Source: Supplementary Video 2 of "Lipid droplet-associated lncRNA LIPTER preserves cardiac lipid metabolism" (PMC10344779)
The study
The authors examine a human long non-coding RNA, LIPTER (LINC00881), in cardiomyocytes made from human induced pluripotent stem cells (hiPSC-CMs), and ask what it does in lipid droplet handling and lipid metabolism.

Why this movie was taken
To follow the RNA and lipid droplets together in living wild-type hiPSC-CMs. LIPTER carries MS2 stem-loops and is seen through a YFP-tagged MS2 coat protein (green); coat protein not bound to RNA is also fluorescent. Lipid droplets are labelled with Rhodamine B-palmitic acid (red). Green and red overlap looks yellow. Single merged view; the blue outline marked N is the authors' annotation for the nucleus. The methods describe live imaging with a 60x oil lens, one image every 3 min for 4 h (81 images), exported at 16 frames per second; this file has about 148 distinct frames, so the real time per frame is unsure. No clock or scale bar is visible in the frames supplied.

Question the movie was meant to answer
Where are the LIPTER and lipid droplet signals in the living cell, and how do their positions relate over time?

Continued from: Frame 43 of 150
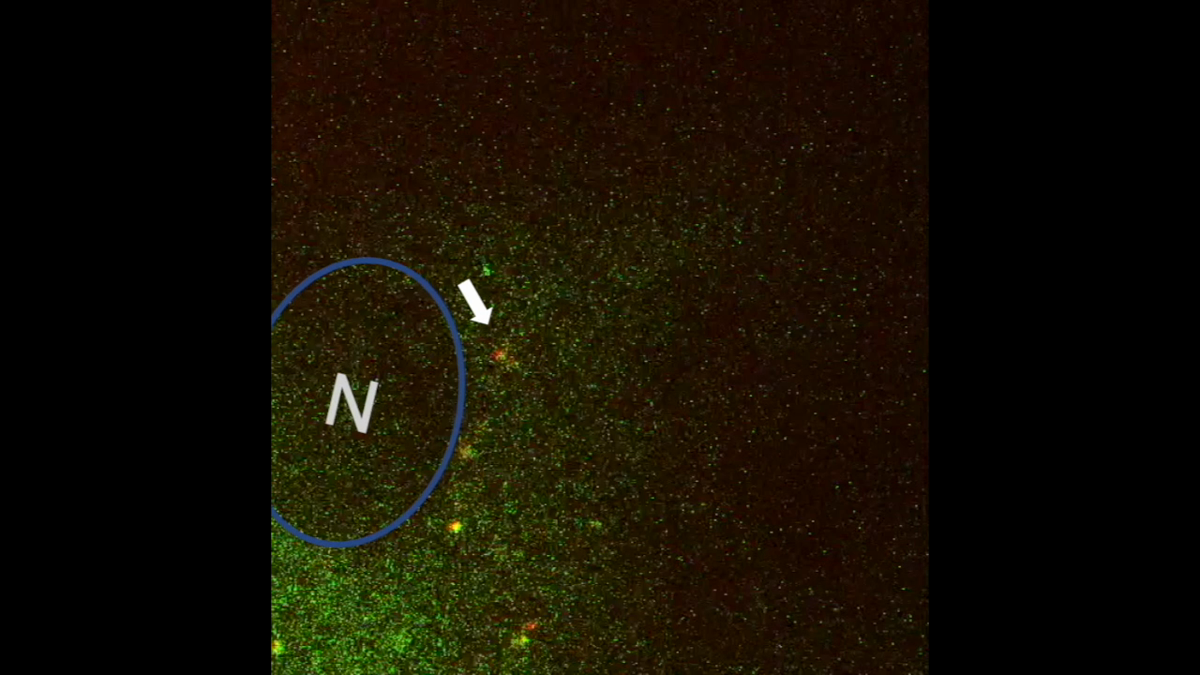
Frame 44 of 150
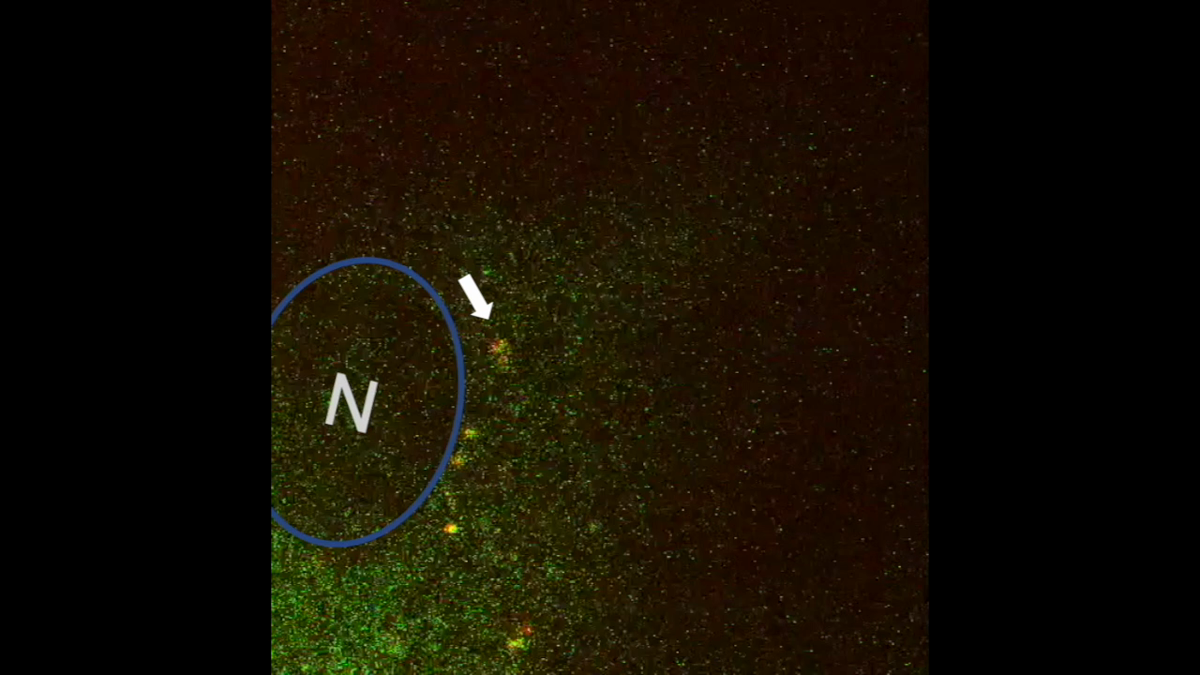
The perinuclear droplets are rearranging locally rather than all drifting together. In this new exposure, the brightest droplet and the distant pair shift slightly in one direction, probably with the cell, while the arrowed cluster moves the opposite way along the nuclear side.

At the nuclear border, two spots, each carrying lipid and coat protein, are now clear. The upper one has brightened from a trace, and both have taken another step along the nuclear edge toward the brightest droplet without changing their spacing. Two droplets carried along the same stretch of nuclear edge, one returning to focus, explains this more simply than fission of a single droplet.

The arrowed cluster regains mixed signal and a lower member, so its earlier dimming was probably turning or focus rather than lipid consumption or LIPTER loss. Its lipid lies toward the nucleus, as in the brightest droplet and most other spots, so a small shift between channels is the simplest explanation. The coat-protein-only particle dims but remains without clear lipid.

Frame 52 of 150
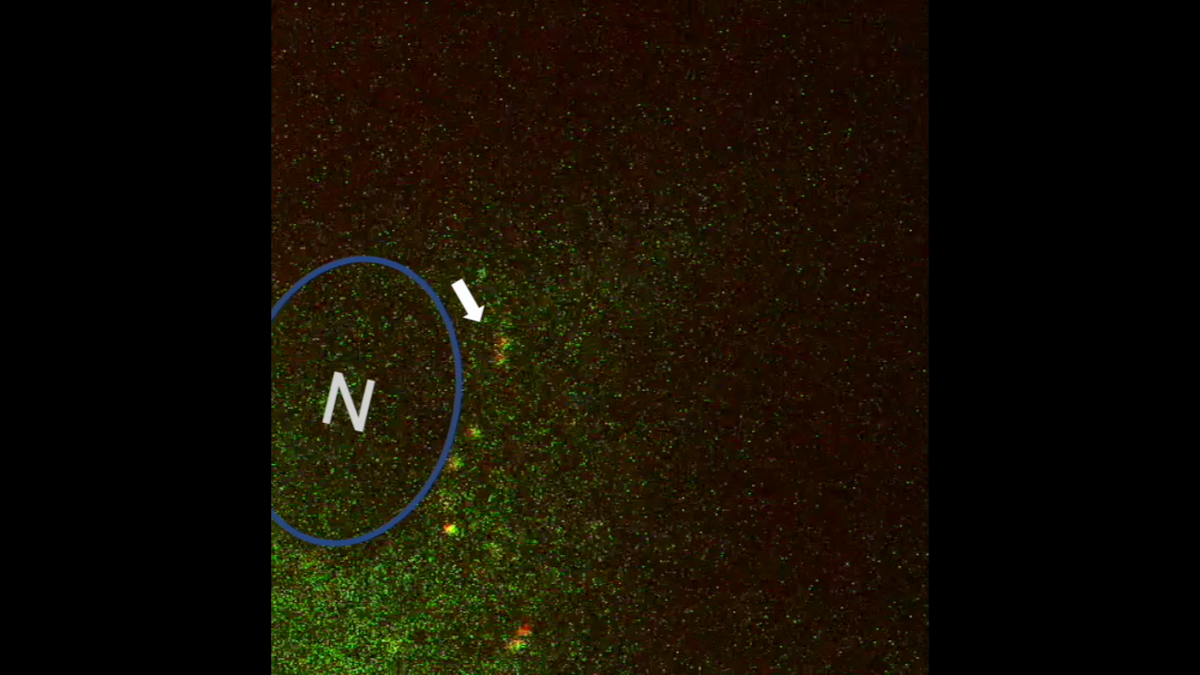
The droplets keep making short, independent moves, consistent with local jostling or brief transport in the crowded perinuclear cytoplasm. In the single new exposure here, the two spots at the nuclear border move slightly farther apart while each keeps lipid and coat protein, which strengthens the reading of two separate droplets. The arrowed cluster stretches into an upper and a lower part and shifts slightly away from the nucleus, while the coat-protein-only particle moves the other way, so whole-cell drift cannot explain both.

The brightest droplet hardly moves. In it, and in both border droplets, lipid lies slightly to the nuclear side of coat protein. The repeated direction again points to a small shift between channels, not to LIPTER coating one face of each droplet. In the distant pair, the mostly lipid member brightens while the mixed one loses some coat-protein signal. A change of focus or rotation could do this, so it does not establish lipid transfer or LIPTER release.

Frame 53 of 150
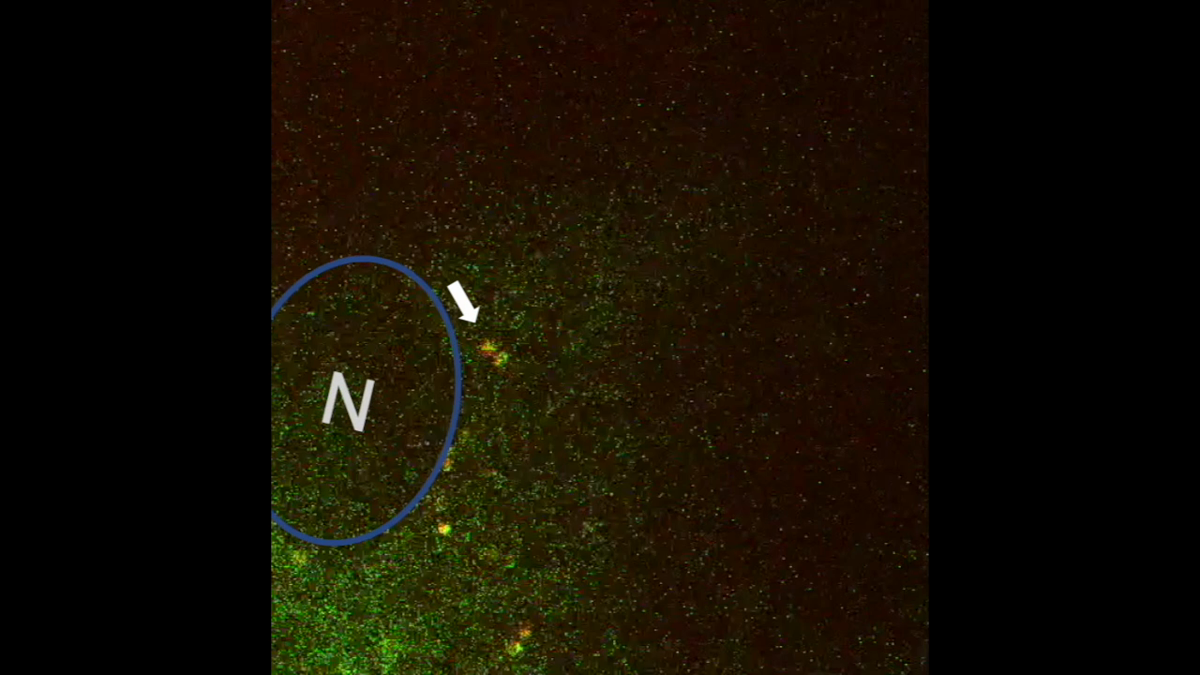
The arrowed droplet cluster appears to turn in place. In this new exposure its upper part swings toward the nucleus while its lower part stays put, and both parts brighten with lipid and coat protein mixed. Two tethered or neighbouring droplets being jostled, or one being pulled a short way, would fit. The cell as a whole did not shift this way, because the distant pair barely moves, while the brightest droplet and the lower border droplet shift only slightly toward the nucleus.

The mixed member of the distant pair regains coat-protein signal, so its earlier loss was probably focus, rotation or noise rather than LIPTER release. The brightest droplet keeps both signals, now more fully overlapped, extending the evidence for lasting association.

The upper border droplet fades to a weak haze, and the coat-protein-only particle dims to a trace that has shifted the same way as the droplets near the nucleus. Both are probably slipping out of the focal plane; droplet consumption or RNA decay cannot be inferred from one exposure.

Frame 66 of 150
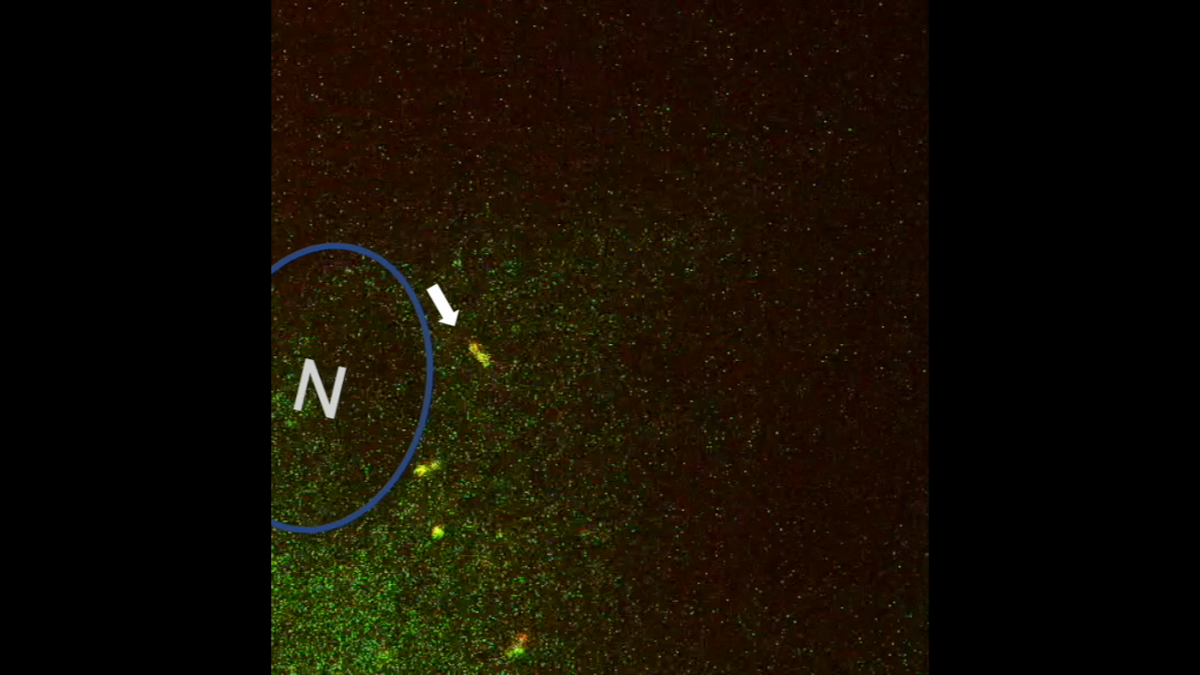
The nucleus and the droplets beside it begin to shift together, and within that shift the two droplets at the nuclear border draw close. Over two new exposures, the nuclear outline, the arrowed cluster and the border droplets all move in the same direction, toward the side where the nucleus lies, while the brightest droplet moves less and the distant pair little. The cluster therefore comes no nearer the nucleus. This looks like part of the cell turning or retracting, rather than each droplet being transported inward.

The upper border droplet returns bright with both signals, so its recent haze was probably loss of focus. It also slides along the nuclear edge two to three times farther than its partner, until the two lie nearly touching. Short transport or pulling on a shared tether probably contributes. They remain distinguishable, so this is close contact, not fusion.

The arrowed cluster first compacts, then stretches out again, with coat protein and lipid mixed along most of its length. Coat protein thus stays with lipid through uneven movement, better support for association than uniform drift. Its share rises at the border pair and brightest droplet, but focus or dye bleaching could explain that without recruitment. The coat-protein-only particle brightens again and moves with the cluster, which points to one lasting particle.

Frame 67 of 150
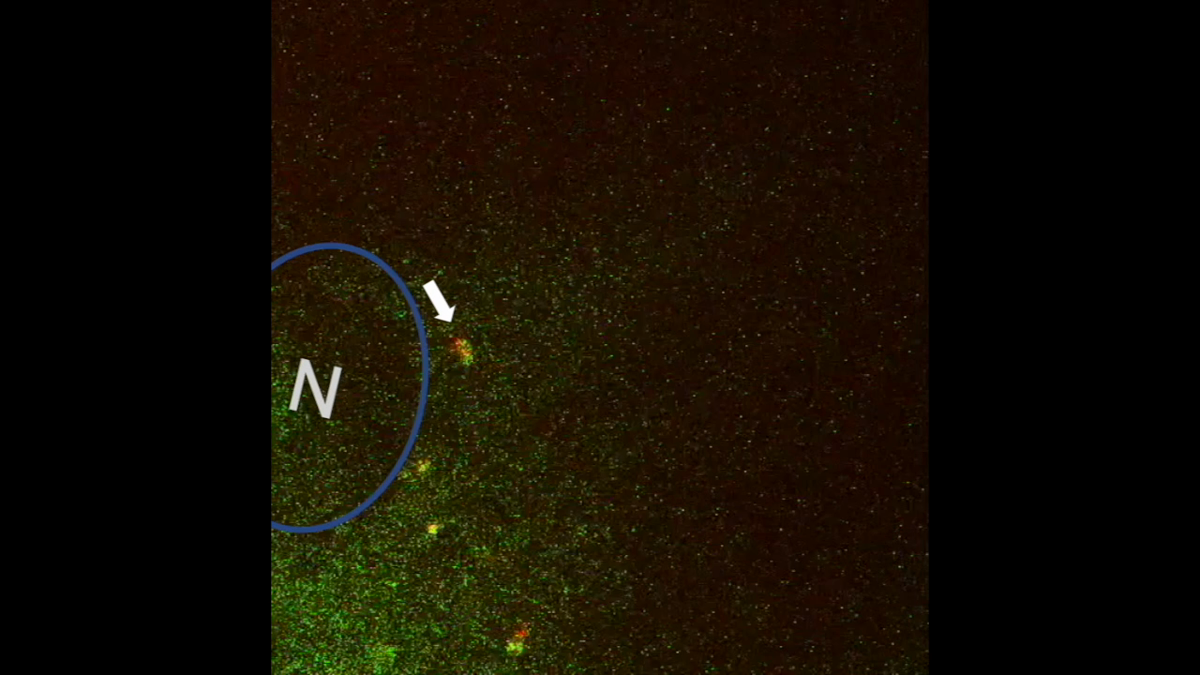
The nucleus, the arrowed cluster and the coat-protein-only particle take another step together, by nearly a tenth of a nuclear width, while the brightest droplet moves only a third as far and the distant pair hardly at all. The cluster keeps its distance from the nucleus, so this is more likely part of the cell turning or retracting than transport of droplets toward the nucleus. The coat-protein-only particle is faint but still present.

The cluster also becomes blurred and less evenly mixed, with lipid now dominating its upper, nuclear-facing part and coat protein its lower, outer end. Adjoining droplets with different coat-protein loads turning could do this, as could movement between channel recordings during this larger step; LIPTER release is not shown.

At the nuclear border, one mixed spot remains clear, with only a faint signal beside it toward the nucleus. Either the pair shifted with the nucleus or one member left focus, so this does not show fusion.

The brightest droplet keeps both signals but looks smaller and loses some coat-protein share, which makes the previous rise more likely a focus fluctuation than recruitment. The distant pair stays side by side, its lipid-rich and mixed members still distinct.

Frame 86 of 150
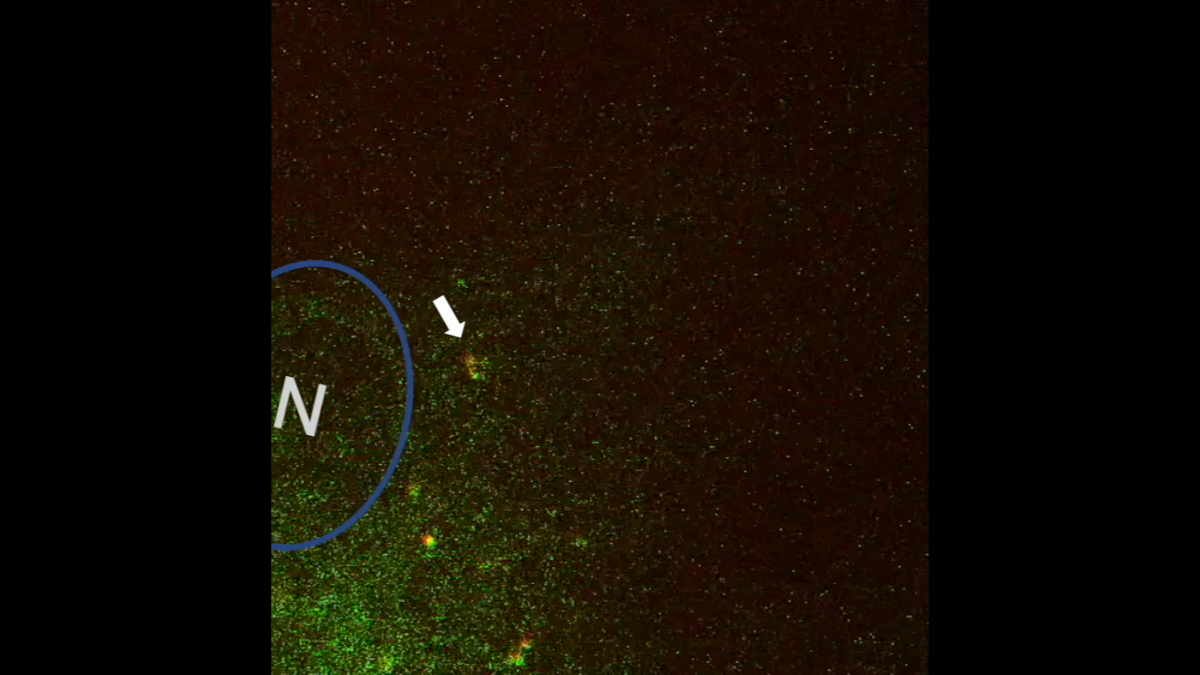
The perinuclear droplets keep moving individually over a slow shared drift. Across four new exposures most spots shift the same way along the nucleus, probably with the cell, but the arrowed cluster also edges away from the nucleus. The border signal makes one larger step toward the brightest droplet and then the gap widens slightly. That could be a short transport run, or the other member of the border pair coming into focus, because the two cannot be told apart across the step.

The coat-protein-only particle near the tip of the nucleus is bright again and lasts through all four exposures, moving outward in the last while the cluster moves slightly back. It can be followed from exposure to exposure back to its first clear view, through its faint moments, so it is almost certainly one long-lived particle. A LIPTER particle off the droplets is possible, but so is a coat-protein aggregate.

The cluster and border spot finally dim, while the brightest droplet keeps both signals, so focus loss is more likely than LIPTER release. Coat protein lies slightly below and outward of lipid at nearly every site, as in earlier exposures, so this is a small standing shift between channels rather than LIPTER moving.

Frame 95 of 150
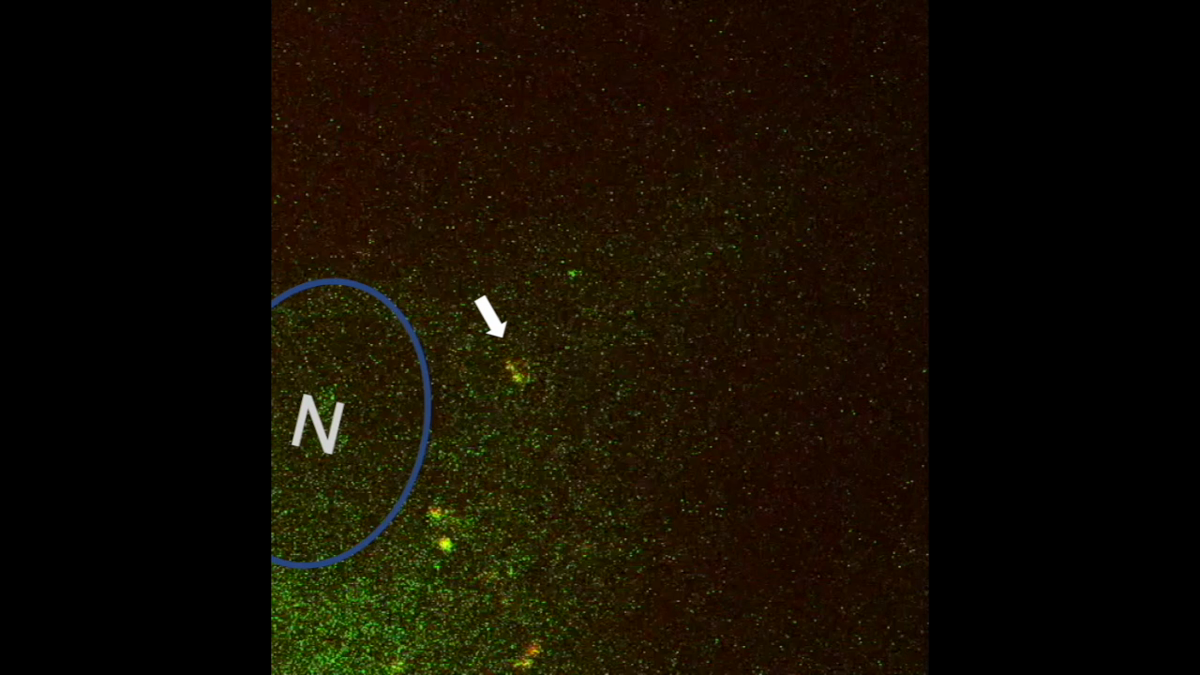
The perinuclear cytoplasm is now moving outward unevenly, as if this side of the cell were shearing, turning or spreading. Over two new exposures, the distant pair barely moves, the brightest droplet and border signal move more, and the arrowed cluster moves farthest of the lipid-bearing spots. The nuclear outline moves the same way by about a tenth of a nuclear width, so part of the cluster's displacement is shared with the nucleus and its gain in distance is modest. Because the shift grows steadily along the nuclear side, shared cell deformation probably carries much of the cluster's motion, and active droplet transport need not be invoked. The coat-protein haze also seems to reach farther out.

The coat-protein-only particle travels more than twice as far as the cluster, mostly in the second step. That suggests additional transport or diffusion of a LIPTER particle or coat-protein aggregate, still without clear lipid.

The border signal nears the brightest droplet without merging. The small offset between lipid and coat protein widens in the first new exposure and narrows in the second, keeping its direction. Movement between channel recordings, added to a standing shift, explains this better than LIPTER rearrangement, while their continued pairing through uneven movement modestly supports association.

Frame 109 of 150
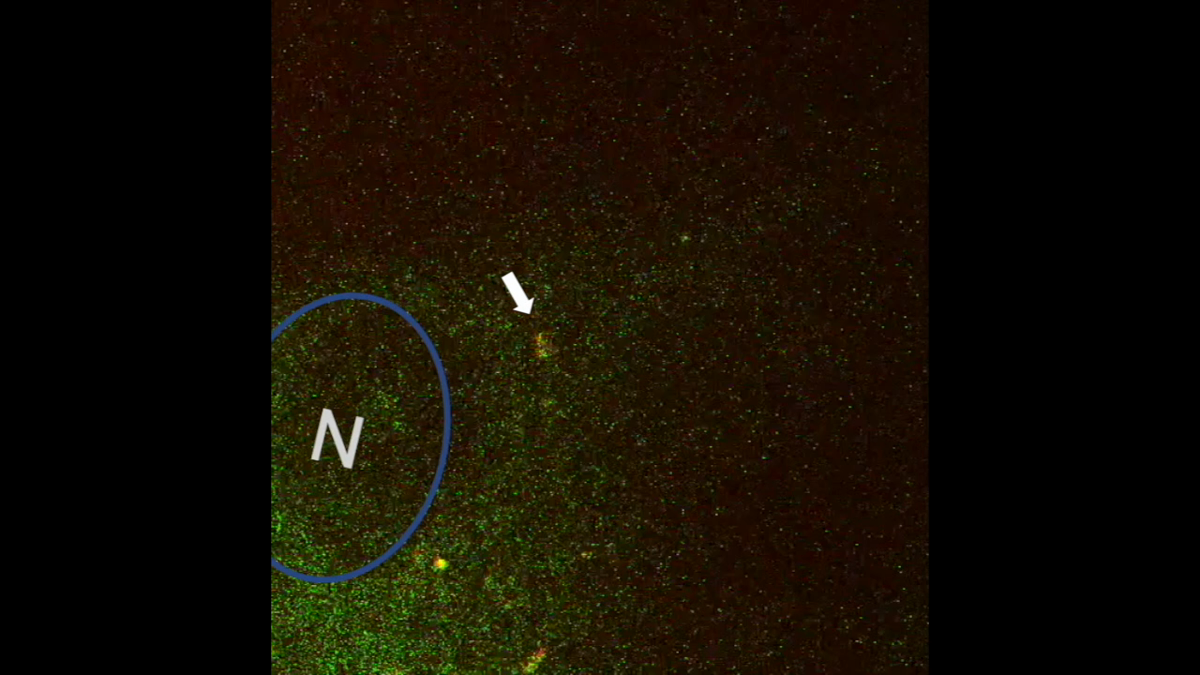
The arrowed cluster and the brightest droplet move apart, so this side of the cell is either stretching or carrying them separately. Across three new exposures, the cluster first jumps along the nuclear side, away from the brightest droplet, then edges outward in smaller steps. The brightest droplet creeps the opposite way, while the distant pair shifts little. Uniform drift cannot explain this, and the simple outward gradient I described before no longer suffices.

Both separating structures keep lipid and coat protein together, which adds modest support for association. The cluster also turns more upright, then dims, probably through focus.

A faint coat-protein-only particle, if the same throughout, travels several times farther than the cluster, always outward. Such persistence suggests directed transport, perhaps motor-driven, or flow in spreading cytoplasm; it could still be a coat-protein aggregate.

The border droplet first lags, then nears the brightest droplet again, leaving only a faint lipid-rich spot beside it. Focus loss or the covering outline could explain that; fusion is not shown.

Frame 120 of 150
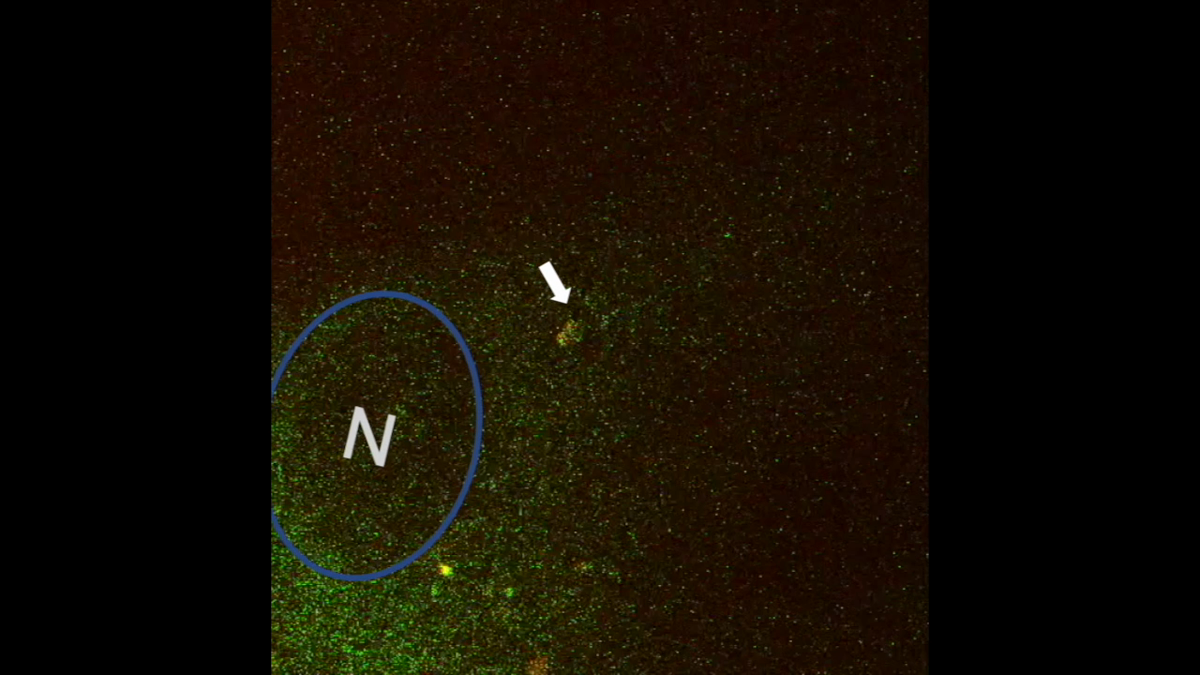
The arrowed cluster keeps separating from the brightest droplet. In the first of two new exposures it moves outward and becomes compact; in the second it moves farther, outward and along the nuclear side. The brightest droplet barely shifts, so uniform drift cannot explain this; local transport or uneven stretching of the cytoplasm could. The drawn nuclear outline advances about as far, so any gain in distance from the nucleus itself is uncertain.

Both structures still carry lipid and coat protein, extending the modest case for association. The cluster re-expands with lipid stronger toward the nucleus, probably by turning or refocusing.

The outer coat-protein-only particle is lost in the first exposure, and a similar one appears farther out in the second. My persistent-transport reading is therefore weaker, since these may be different particles. Near the brightest droplet, a weak spot becomes coat-protein-rich, but focus could explain that without LIPTER recruitment. A lipid-bearing spot below the cluster is clear in only one exposure, so it may have crossed the focal plane. The distant pair blurs, partly cut off by the field edge.

